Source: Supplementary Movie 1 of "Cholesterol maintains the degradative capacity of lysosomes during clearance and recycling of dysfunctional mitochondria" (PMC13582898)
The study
The authors treat cultured human cells with oligomycin plus antimycin A (O/A), which depolarises mitochondria and triggers mitophagy (delivery of damaged mitochondria to lysosomes for digestion), and ask where cholesterol is in the cell during this process.

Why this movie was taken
It follows individual vesicles over time in a live N/TERT cell (immortalised human keratinocyte) treated with O/A. Left: EGFP-GRAM-W, a cholesterol biosensor (green). Middle: TOM20-mScarlet, a mitochondrial marker (magenta). Right: merge. The region shown is around the plasma membrane. The paper says the vesicles followed were positive for TOM20-mScarlet and for the lysosome dye LysoTracker Deep Red, which is not shown here. Spinning-disc confocal structured illumination microscopy; imaging began 30 min after O/A was added, one frame every 2 min, 60 frames. The printed clock (00:00 to 01:58) fits hours:minutes, apparently from the start of imaging. The whole three-panel image is 3.3 x 9.9 µm, so each panel is about 3.3 µm wide.

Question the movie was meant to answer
Does the cholesterol sensor signal at vesicles containing the mitochondrial marker change over time during O/A treatment, and if so, how and when?

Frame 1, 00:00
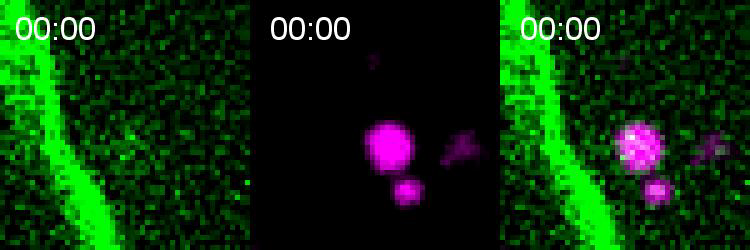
GRAM-W is a cytosolic protein domain that, in other work, binds membranes whose cytosol-facing leaflet holds accessible cholesterol together with anionic lipids such as phosphatidylserine; it gathers mainly at the plasma membrane, the cell's main cholesterol store, and also marks some lysosomes (PMC10600248). TOM20 sits in the mitochondrial outer membrane. O/A blocks both the respiratory chain and ATP synthase, so mitochondria depolarise and fragment, and they can then be engulfed and passed to lysosomes. The movie asks whether the membrane around such cargo becomes rich in accessible cholesterol, and when. Because the sensor works from the cytosol, it would report the vesicle's outer face, not cholesterol inside it.

About 30 min into O/A, accessible cholesterol is concentrated at the cell surface, where GRAM-W forms a continuous strong band. Less than a micrometre inside lie two compact, round TOM20 bodies, roughly 0.6 and 0.4 µm across, with a fainter fragment nearby. Their shape fits mitochondrial pieces, probably already enclosed; the paper calls the vesicles it followed LysoTracker-positive, but this frame cannot show acidity. Neither body has a GRAM-W rim. A faint patch of sensor overlies the large body, slightly above the speckled cytosol, while the small body, also strongly TOM20-positive, has none. Leakage from TOM20 is therefore unlikely to explain the whole patch, but one frame leaves binding doubtful. The starting state is mitochondrial cargo with little detectable cholesterol on its surface and no resolved enclosing membrane.

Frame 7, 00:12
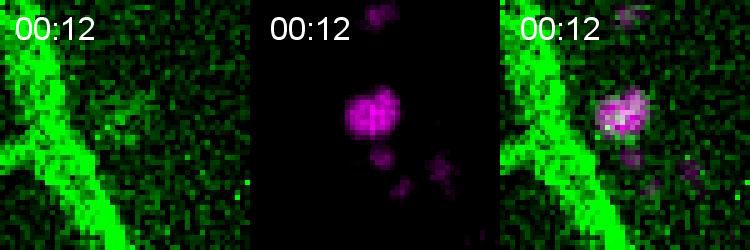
The large TOM20 body now probably carries a little accessible cholesterol on its cytosolic face, though far less than the cell surface. A weak, patchy GRAM-W haze stays with this body as it shifts, and is clearest from 00:06, with a hint of a broken rim at 00:10. This strengthens the case for weak binding, which I treated as doubtful at 00:00. Bleed-through from TOM20 is a less likely cause, because the haze persists at 00:12 when TOM20 is dimmer. The gain is still close to the noise, and no closed rim has formed.

The large body keeps its size but becomes two-lobed at 00:12, perhaps because a smaller body has docked, begun to fuse, or merely overlaps it. Small TOM20 bodies come and go between frames, so they are mobile or drifting through focus; their dimming is not evidence of digestion. The plasma membrane also remodels, gaining a GRAM-W-positive branch on the side away from the vesicles, either a fold or contact with a neighbouring cell.

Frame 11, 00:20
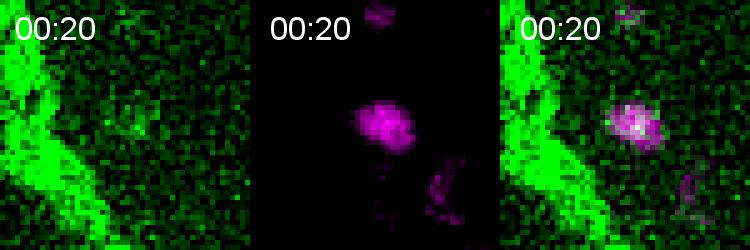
The large TOM20 body keeps a low level of accessible cholesterol, with no convincing rise. GRAM-W stays with it as it drifts slightly inward, but the signal overlies the cargo rather than its edge, as short streaks at 00:16 and a compact central patch at 00:20. That pattern resolves no enclosing membrane. It could be sensor on the upper or lower face of a vesicle, on a membrane wrapped tightly round the cargo, or partly leakage from TOM20. Leakage alone is unlikely, because the central patch is stronger at 00:20 than at 00:00 although TOM20 is dimmer. Any cholesterol delivery is slow or has barely begun.

The two lobes round up from 00:14, so a neighbour may have merged or simply stopped overlapping. A smaller body touches the large one at 00:14 and is gone at 00:16; without clear growth of the large body, uptake cannot be told from loss of focus. TOM20 remains strong, giving no sign of digestion.

At the cell surface, the GRAM-W band separates into two strands around 00:14–00:16, then largely closes up by 00:20, leaving a small gap. This favours two apposed membranes, probably of neighbouring cells, though a fold remains possible.

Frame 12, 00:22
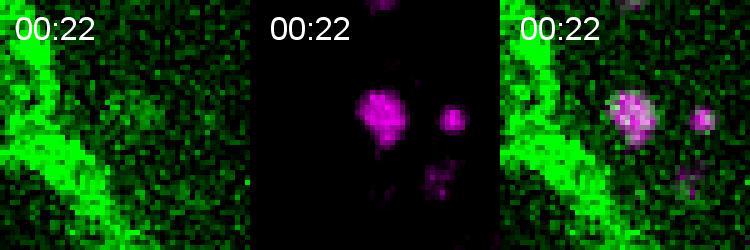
Accessible cholesterol on the large TOM20 body stays low. The GRAM-W haze still follows this body as it shifts slightly, and it is diffuse and patchy, with no rim. The body keeps strong TOM20 and tapers on one side, probably by turning or overlapping a small fragment.

A compact TOM20 body about 0.35 µm across appears roughly 1 µm deeper in the cytoplasm, while the faint crescent nearby shrinks to a dim cluster. The compact body most likely moved into focus; part of the crescent rounding up is possible, but two minutes between frames hides the path. It has no distinct GRAM-W rim and only about a third of the large body's sensor signal, although its TOM20 is nearly as bright. That difference supports weak binding at the large body, because leakage from TOM20 should affect both.

At the cell surface, the small gap left between the GRAM-W strands widens again. Repeated opening fits flexible, apposed membranes or a fold.

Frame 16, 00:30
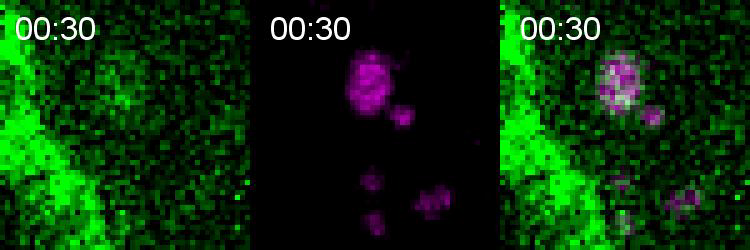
The large TOM20 body still carries only a little accessible cholesterol on its outer face, but there is a first hint that the sensor reaches beyond the cargo. GRAM-W forms a patchy outline at 00:24 and, at 00:28, a halo that extends past the TOM20 edge on all sides, before weakening to a patchy haze at 00:30. The haze does not fade in step with TOM20, which dims by 00:30, so bleed-through is unlikely. The centre is still filled, so no hollow ring proves an enclosing membrane. The merge looks paler at 00:30 mainly because TOM20 fell, not because cholesterol rose.

The body rounds up by 00:24, then becomes oval and mottled at 00:30. Early breakdown of its cargo could do this, but so could tilting, focus or bleaching. A small TOM20 body appears beside it at 00:26 and stays close through 00:30, suggesting tethering or chance proximity; the two do not visibly fuse.

A GRAM-W-rich spot appears at 00:24 beside the faint TOM20 cluster, and a weaker spot is still nearby at 00:26–00:28; it may be a passing endosome. The surface strands part widely at 00:24–00:26, then draw together, still fitting flexible apposed membranes or a fold.

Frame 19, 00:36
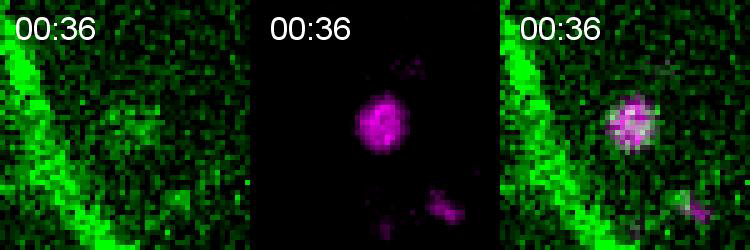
The large TOM20 body still holds only a low level of accessible cholesterol on its outer face, with no sustained rise. GRAM-W is a haze at 00:32, forms a broken ring partly outside the TOM20 edge at 00:34, and is patchy again at 00:36. It follows the body as it moves roughly 0.5 µm, so weak binding to an enclosing membrane remains likely.

The body is round by 00:32 and its TOM20 brightens by 00:34–00:36. This weakens the breakdown and bleaching readings I offered at 00:30; tilting or focus explains that frame better. The small neighbour is gone at 00:32, but without clear growth of the large body, fusion is unproven.

A compact GRAM-W spot lies beside the fainter, deeper TOM20 cluster at 00:34 and 00:36. It may be a cholesterol-bearing endosome or lysosome meeting that cargo, or a chance passer-by; it sits alongside rather than around the cluster.

The plasma-membrane strands, still branched at 00:34, draw into one straighter band by 00:36.

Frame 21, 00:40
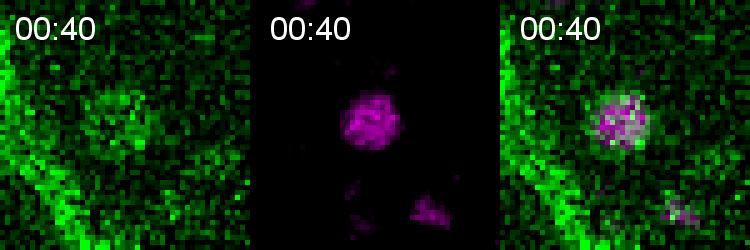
Accessible cholesterol on the large TOM20 body may be starting to build up, though one frame cannot establish a rise. GRAM-W is only a patchy haze at 00:38, but at 00:40 it forms one of the clearer broken rings so far, with stretches just outside the TOM20 edge, and its rim signal is the highest yet. That fits sensor on an enclosing membrane. A general gain in sensor brightness is unlikely, because the plasma-membrane band is dimmer at the same time. Earlier outlines faded within minutes, so persistence is the test.

The body becomes three-cornered, broader and dimmer in TOM20 at 00:38, then rounds up by 00:40, slightly wider than at 00:36. It may have touched or absorbed a fragment, or simply tilted or flattened.

The GRAM-W spot stays beside the deeper TOM20 cluster at 00:38, then loses its compact form by 00:40. Contact lasting several minutes makes a chance passer-by less likely, but its fate is unclear. The plasma membrane and the vesicle both shift outward by 00:40, which fits movement of the cell or stage rather than separation of the two.

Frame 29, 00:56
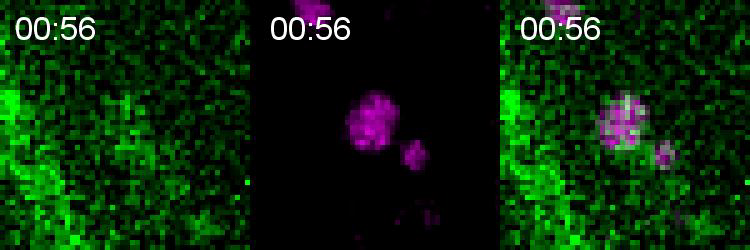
The large TOM20 body holds on to the accessible cholesterol it showed at 00:40. The GRAM-W ring is nearly closed and just outside the TOM20 edge at 00:42, then alternates between a filled halo and a broken outline. Through these changes its rim signal stays at about twice the level of the first 26 min until 00:54, extending past the cargo on most or all sides. This is the first gain that lasts more than a frame or two. It falls sharply at 00:56, but that is one frame, so focus or tilt could cause it. The plasma-membrane band is no brighter over this period than before, so a general gain in sensor brightness does not explain the halo. TOM20 dips at 00:52 but recovers, giving no sign of digestion.

A small TOM20 body sits beside the large one from 00:50 to 00:56, with centres about 0.6–0.7 µm apart, dim at 00:52 and touching at 00:54, when a GRAM-W patch lies at their junction. By 00:56 the patch has faded and a gap separates them. Tethering or chance proximity is possible, perhaps with a passing endosome; fusion is not seen.

Beside the deeper TOM20 cluster, a strong GRAM-W structure is elongated at 00:42, compact at 00:46, split into two spots at 00:48 and still bright at 00:52, then fades. A second GRAM-W spot lies close to the large body at 00:42 only. The changing shapes suggest mobile, tubular endosomes or lysosomes.

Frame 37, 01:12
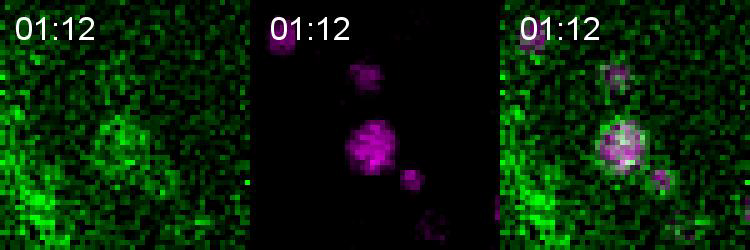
Accessible cholesterol is retained around the large TOM20 body, with no further build-up. GRAM-W forms a broken outline extending beyond the TOM20 edge at 00:58 and 01:00, weakens to haze at 01:02–01:06, then recovers part of its strength by 01:10 and 01:12, so the fall at 00:56 was temporary. Dim, tapered TOM20 accompanies the weak frames from 01:02, which points to tilting or focus, but TOM20 is equally dim at 01:00 when the outline is strong, so focus explains only part of the flicker. Signal beyond the cargo edge still argues against bleed-through.

The small TOM20 neighbour stays about 0.6–0.7 µm from the large body, centre to centre and on the same side of it, throughout. Tethering is plausible, and the two remain distinct. GRAM-W is also raised over this neighbour, with a peak on it at 01:06 and a faint arc at 01:12, perhaps its own membrane.

Near the deeper TOM20 cluster, a bright, compact GRAM-W spot at 01:00 elongates at 01:02 and again at 01:06, then becomes indistinct, fitting a mobile endosome or lysosome. The large body's TOM20 persists, with no evident digestion.

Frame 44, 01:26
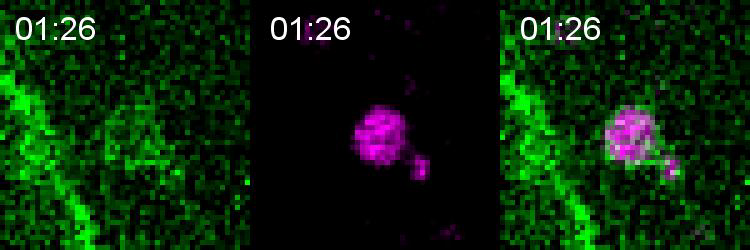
Accessible cholesterol persists around the large TOM20 body at about the level reached near 00:40, without a clear further rise. GRAM-W remains a haze or incomplete outline, patchy at 01:22 and again a broken ring partly beyond the TOM20 edge at 01:26, when its centre is darker. The body is round and bright in TOM20 at 01:22, yet no ring is resolved, so tilt and focus cannot account for all the flicker; weak signal and noise, or uneven binding, probably contribute.

The pair of bodies shifts by about 0.2 µm and stays distinct at a nearly constant spacing, which fits tethering, though drift of the whole region could also carry them together. GRAM-W stays raised over the small neighbour and is clearest there at 01:20 and 01:26, so this second cargo may carry some accessible cholesterol on its own membrane; a contact site or a small endosome between the two is also possible. The large body's TOM20 centre dims at 01:14–01:16, then fills in; with strong TOM20 at 01:26, this is not evidence of digestion.

The plasma membrane loosens into patches and strands, then draws into a sharper band nearer the vesicle by 01:26, with a side branch or fold.

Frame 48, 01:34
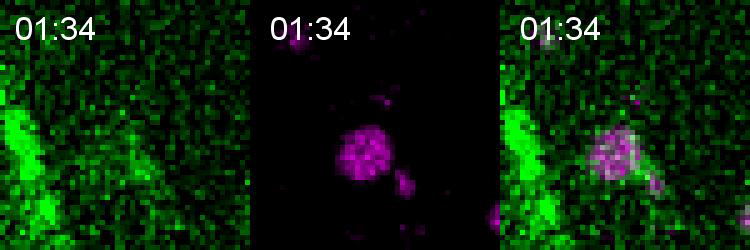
Accessible cholesterol around the large TOM20 body is resolved again, most convincingly at 01:28–01:30. There GRAM-W forms a broken ring, heaviest on the side facing the small neighbour and partly beyond the TOM20 edge. TOM20 is dimmer at 01:30 while the plasma-membrane band is about as bright as before, which argues against bleed-through or a general gain in sensor brightness. The outline softens at 01:32, and by 01:34 mostly a patch remains near the junction with the neighbour, so binding is probably uneven, or a small endosome sits there. The rim is back near its level of the past 50 minutes, so a lasting further rise is unproven.

TOM20 dims modestly in the large body while it stays round and similar in size, fitting bleaching or focus better than digestion.

The pair shifts about 0.3 µm toward the cell surface, but the plasma membrane and a distant TOM20 fragment shift in roughly the same direction. Bulk movement of the cell or stage could explain this, so shared motion alone does not show tethering; their persistent closeness still allows it.

The surface band frays, then becomes thick and strong by 01:34, probably through folding or refocusing.

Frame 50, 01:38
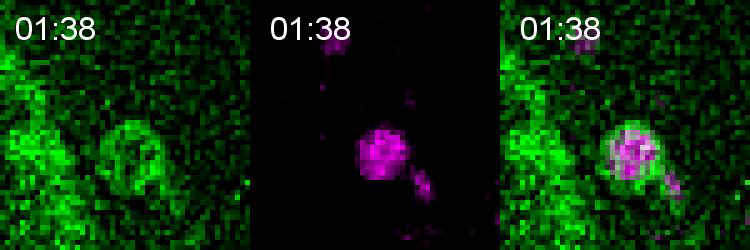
Accessible cholesterol around the large TOM20 body now appears to be rising. GRAM-W re-forms a broken ring at 01:36, and by 01:38 it is a thick, nearly closed ring about 0.9 µm across around a TOM20 core of roughly 0.7 µm, with a darker centre. This is the clearest sensor-coated enclosing membrane so far. A general gain in sensor brightness is unlikely, because the plasma-membrane band is dimmer and more diffuse at 01:38. TOM20 brightens slightly, so better focus may contribute, but it would not by itself put sensor outside the cargo. GRAM-W binding also needs anionic lipid, so added phosphatidylserine could help recruit it. The movie does not report the source. Fusing endosomes or lysosomes, lipid transfer at membrane contacts, or export of cholesterol from the vesicle's own lumen are possible; in HeLa cells, inhibiting the exporter NPC1 lowers GRAM-W on lysosomes (PMC10600248). The next frames must show that the ring lasts.

GRAM-W also extends along the small neighbour, perhaps as its own membrane or a bridge; the TOM20 bodies remain distinct. Both shift about 0.2 µm inward, as does the broadened plasma membrane, so bulk movement or a changed focal plane is likely. The retained TOM20 shows no evident digestion.

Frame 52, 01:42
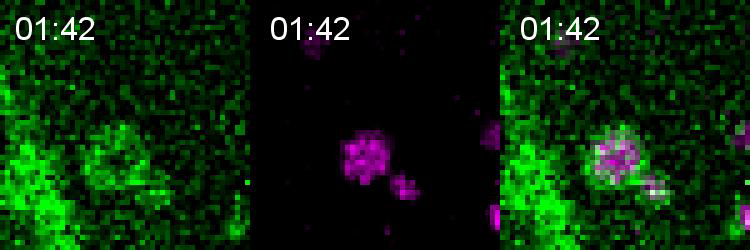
The large TOM20 body keeps its raised level of accessible cholesterol, so the ring at 01:38 was not a one-frame event. GRAM-W is more patchy at 01:40, still partly beyond the TOM20 edge, then forms a more continuous ring with a darker centre at 01:42. All four frames from 01:36 stand above the average of the preceding hour, which supports a second step up, though the ring has not strengthened beyond 01:38. The plasma-membrane band is brighter by 01:42, so better focus may sharpen that last ring.

The small neighbour carries a strong GRAM-W patch overlapping its TOM20, which continues the weaker signal seen on it since about 01:06 and suggests that accessible cholesterol marks this second cargo too rather than only a bridge. The two bodies stay distinct, so fusion is not shown. They move about 0.2 µm toward the cell surface, but a distant TOM20 fragment shifts similarly, fitting bulk motion. TOM20 in the large body dims slightly and looks mottled at similar size, which is not enough to indicate digestion.

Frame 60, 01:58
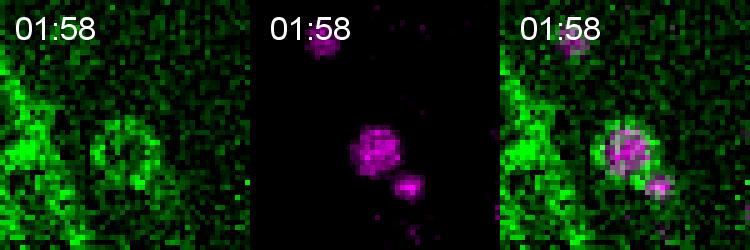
The vesicle holding the large TOM20 body now keeps accessible cholesterol on its cytosolic face. GRAM-W forms a closed ring at 01:44, fades to a faint outline at 01:48, peaks as a thick, nearly complete ring at 01:52–01:54, and still surrounds the cargo at 01:58. The 01:44 ring coincides with a diffuse plasma membrane, while at 01:48 a sharp surface band accompanies a weak ring, so overall sensor brightness does not explain it. TOM20 in the large body is also at its dimmest at 01:48, so that dip is probably a focus change rather than loss of cholesterol.

The ring is about 0.9 µm across around a 0.7 µm TOM20 core, fitting the limiting membrane of an autolysosome. The sensor pattern has also changed: in the first half hour a faint signal filled the cargo area, whereas now the rim is strong and the centre weak. Rim signal has risen in two steps, to about twice its early level near 00:40 and to nearly three times that level from 01:36, about two hours after O/A. The source is not visible; endolysosomal fusion, lipid transfer at contacts or export from the vesicle's own lumen are possible.

The neighbour stays attached or close but distinct, about 0.6 µm away, with GRAM-W over it in nearly every frame. Most of the TOM20 signal in the large body remains, about 15% lower overall than in the first half hour, which bleaching or focus could explain. Because mScarlet resists acid and lysosomal proteases (PMC10085801), persistent signal does not rule out digestion.

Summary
GRAM-W binds membranes whose cytosolic face holds accessible cholesterol and anionic lipid, while TOM20 marks mitochondrial cargo. At 00:00, about 30 min into O/A, accessible cholesterol was concentrated at the plasma membrane, and a round TOM20 body just inside carried only a faint sensor patch and no rim. Until about 00:26 the haze filled the cargo area without resolving a membrane. Between 00:28 and 00:40 the sensor began to reach past the TOM20 edge, and from 00:40 to 01:34 rim signal held, with flicker, at about twice its early level. From 01:36 it stepped up again, to nearly three times that level: a thick ring formed at 01:38, peaked at 01:52–01:54 and remained at 01:58, with a dark centre. It lay outside the TOM20 core, so the sensor probably coated an enclosing membrane, as expected for an autolysosome. The cholesterol source was not seen. Endolysosomal fusion and lipid transfer are possible, and so is export from the vesicle's own lumen, since in HeLa cells GRAM-W on lysosomes depends on NPC1 (PMC10600248). A smaller TOM20 body stayed about 0.65 µm away from 00:50 onward without fusing. Most TOM20 signal persisted, but mScarlet resists acid and lysosomal proteases (PMC10085801), so digestion cannot be judged.

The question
Yes, for the large vesicle: GRAM-W rises from a faint haze to a distinct ring, in two uneven steps. The first, near 00:40, is about 70 min after O/A; the second, from 01:36, is about two hours after O/A, with the strongest ring at 01:52–01:54. The cytosolic background hardly changes and the surface band is weaker at 01:58 than at 00:00, so a general gain in sensor brightness does not explain the ring. Its position outside TOM20 argues against bleed-through, and so does the near absence of sensor on small TOM20 bodies that were almost as bright early on. The movie answers partly. Focus and noise blur the onset, one vesicle dominates, and neither an untreated cell nor LysoTracker is shown. The cargo is already compact and probably enclosed at the start, so the order of engulfment and cholesterol gain is not shown. The movie cannot separate cholesterol gain from added anionic lipid or establish that O/A caused it.

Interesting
The small neighbour keeps a nearly constant spacing and bearing for over an hour, and GRAM-W is raised over it in nearly every frame, most strongly around 01:42–01:44. It may be a second cargo vesicle gaining cholesterol, tethered to the first. Confidence is moderate for the signal and low for the tether, since the whole region drifts and overlap or a small endosome could contribute. Faster volumetric imaging with endosome and contact-site markers, then correlative electron microscopy, would test this.

Cargo bodies differ from early on: at 00:00–00:22 small, bright TOM20 bodies carried little or no sensor while the large body carried a clear haze. Later, the printed clock hides most of the other distant body, so it cannot serve as a comparison. Sensor binding may depend on vesicle maturity, or the small bodies may be unenclosed. Confidence is moderate for the difference and low for its cause. Tracking many bodies with LC3, LAMP1 and an acidity reporter would test this.

Surface GRAM-W weakens mainly before about 01:12, overlapping the first step on the vesicle, but it does not fall further, and partly recovers, during the larger second step. Simple transfer or competition for sensor therefore fits poorly. Confidence is low because part of the band leaves the view and bleaching, focus, folding and display saturation affect it. Whole-cell volumes, untreated controls, a separate membrane marker and a second cholesterol sensor would help.

